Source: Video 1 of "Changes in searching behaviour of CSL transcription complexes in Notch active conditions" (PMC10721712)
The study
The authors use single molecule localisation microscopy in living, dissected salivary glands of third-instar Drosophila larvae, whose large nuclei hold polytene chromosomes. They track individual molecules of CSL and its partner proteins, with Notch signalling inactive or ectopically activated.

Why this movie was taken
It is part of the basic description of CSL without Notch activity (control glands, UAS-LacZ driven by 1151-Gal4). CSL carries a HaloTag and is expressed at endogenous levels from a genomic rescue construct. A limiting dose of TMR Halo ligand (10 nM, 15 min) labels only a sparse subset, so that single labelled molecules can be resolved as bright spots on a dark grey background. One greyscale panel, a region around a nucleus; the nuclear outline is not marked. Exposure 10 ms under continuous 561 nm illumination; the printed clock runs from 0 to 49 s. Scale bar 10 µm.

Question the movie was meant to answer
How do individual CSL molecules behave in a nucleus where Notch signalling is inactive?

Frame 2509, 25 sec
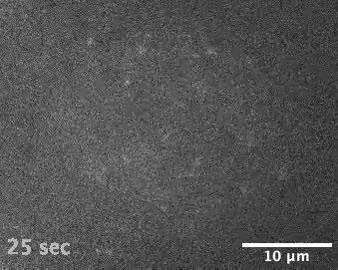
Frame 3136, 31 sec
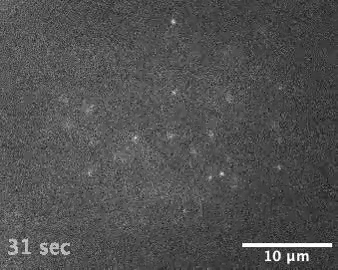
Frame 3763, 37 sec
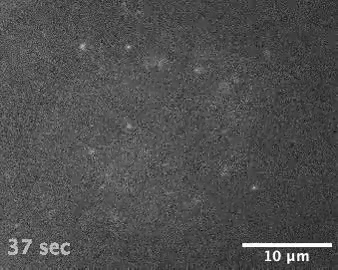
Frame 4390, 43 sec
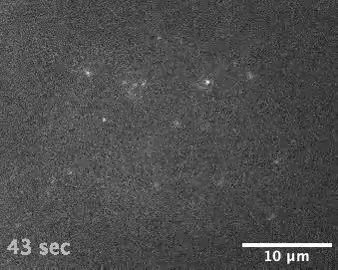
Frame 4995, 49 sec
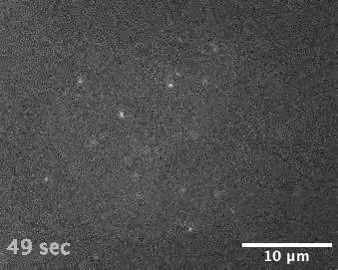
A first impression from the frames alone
Three or more CSL molecules line up in a straight row at the same time, possibly across one polytene band. Seen: at 43-44 s at least three spots lie in a nearly straight row of about 2 µm, with a faint haze along one side. The notes find none of them clear at 42.8 s, and all gone by 44.9 s. Most other molecules appear singly, so a row arriving almost together is unusual. Established: in polytene chromosomes the many aligned copies of one locus form a transverse band a few µm wide, so several CSL molecules at one target locus would appear as a line and not a point. Inference: the row may be one accessible locus briefly occupied on several chromatid copies without Notch, a short-lived many-copy hub. The notes looked for point clusters and could have undervalued a line. Chance neighbours, or one molecule hopping between dwell points, remain possible.

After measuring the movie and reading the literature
Three-spot CSL row is compatible with chance
Once in one fly nucleus, three labelled molecules of a gene-control protein briefly sat in a 2 µm line, but they arrived one after another, a separate blurred smear filled in the line, and one such line is not more than chance can give, so a special DNA site is not shown.

First, what could not be tested: no DNA or locus channel accompanies the movie, and only every ninth frame was available. The cause of the row is therefore unproven. The chance test concerns one event in one nucleus and has low power.

Salivary gland chromosomes carry many aligned copies of each gene, so a locus can look like a line. The source paper shows this: the tagged E(spl)-C locus is a string of about five beads. 

The row exists, but not as first described. Three spots are lit in four of four sampled exposures, frames 4393-4420, spanning 2.15 µm and deviating 0.10 µm from straight. One hopping molecule cannot do this. They did not arrive together: the left spot is present from about 42.1 s, the middle from 42.6 s, the right only at 43.1-43.4 s. The first two remain as a pair until about 44.0 s. The impression of a filled line comes from a separate triangular smear, isolated by subtraction. I infer that it is out of focus, because similar blurs occur elsewhere.

Is the alignment special? Movie 1 has one lasting straight triplet against 0.14-0.24 expected when track times are shifted on the same map, p=0.13-0.20 across settings. Close pairs match chance (48 against 47). The segment was not a preferred place at other times: 10 detections, against 12.1 on random segments.

Some results point the other way. The left and middle spots disappear in the same 90 ms step; only 3 of 125 distant long-lived pairs do so, though this was noticed afterwards. In CSL without Notch at 50 ms, straight triplets are twice the expected number (23 against 11.4). All close triplets rise there equally, with a straight share of 0.075 against 0.088, so this is neighbour clustering or beaded blurs counted more than once, not lines. The other four movies show no excess of lines.

The best reading is chance neighbours, a brief third spot and a blurred smear. A shared locus remains possible for this event at about one in nine.

The paper does not report the event in any of its eight figures. It plots Notch-Off clusters of bound CSL accumulated over minutes, no clear CSL enrichment at E(spl)-C without Notch (1.13), and a line of bound tracks with Notch. Earlier work from the same group shows the prominent band with Notch active. These flies carry the E(spl)-C label, so overlaying its image on this position would be the direct test.

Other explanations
1) CSL molecules on aligned copies of one polytene locus (about 12%). For: tagged E(spl)-C is a beaded line of about five dots over roughly 4 µm (Fig 3B), so the shape fits; L and M stay fixed and end together. Against: no significant excess of lines, no return to the segment, staggered onset, no locus signal shown.
2) The row wholly or mostly one blurred emitter's distorted image (about 8%). For: gap, haze and R are brightest together; triangular or beaded blurs occur elsewhere in movies 1 and 3; close pairs (<1 µm) in the CSL Notch-Off 50 ms and Hairless movies start and end together too often (0.24 and 0.42, against 0.05 and 0.09 for far pairs); L and M end together. Against: L precedes M by about 0.5 s and R by about 1 s; L and R are compact; movie 1 pairs show no such synchrony (0 of 7 under 1 µm, about 1 of 47 at 1-2.6 µm).
3) One molecule hopping between three stops (<1%): excluded in the 4 sampled frames where all three are lit.
4) Compression or frame repeats (<2%): checks.

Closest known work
Nearest: PMC10721712 (source, opened): same tissue, tag and labelling; a line-shaped locus and a line of bound CSL tracks in Notch-On, and accumulated bound clusters in Notch-Off; no simultaneous row. Left as new: nothing established, only one simultaneous triplet compatible with chance.
PMC5855320 (opened, passages): CSL transient and diffuse in Notch-Off, prominent band at E(spl)-C in Notch-On, single-molecule tracks mapped on it; same band idea, other Notch state.
PMC11087053 (opened, passages): Mam and CSL hubs at E(spl)-C in Notch-On; diffuse in Notch-Off with a low CSL level at the locus; averaged or accumulated, not simultaneous single molecules.
PMC13581189 (opened, passages): live polytene bands as readout of locus-specific binding, LacI fusions, not CSL.
PMC12965292 (not opened, abstract only): Notch-induced hubs under endogenous signalling.

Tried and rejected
Not runnable: contiguous 10 ms frames; DNA or locus marker. 
Rejected: joint arrival; single hopping molecule; repeatedly used line; significant excess of straight triplets in movie 1 under five settings; whole row explained by one simultaneous emitter (staggered timing); compression artefact. The triplet test did find the visible row (frames 4393-4420), so its null result is not blindness, though one nucleus gives low power. 
Results that do not fit a purely random picture: CSL Notch-Off 50 ms has more close pairs (836 vs 669 +/- 22) and triplets (308 vs 129.6) than its own shuffled map, CSL Notch-On slightly more pairs (1131 vs 1065 +/- 29) and Hairless more triplets (21 vs 12.1, p=0.04). Beaded blurs counted as several spots can explain part; true short-lived clustering is not excluded. Movie 1 and H2AV show no such excess.

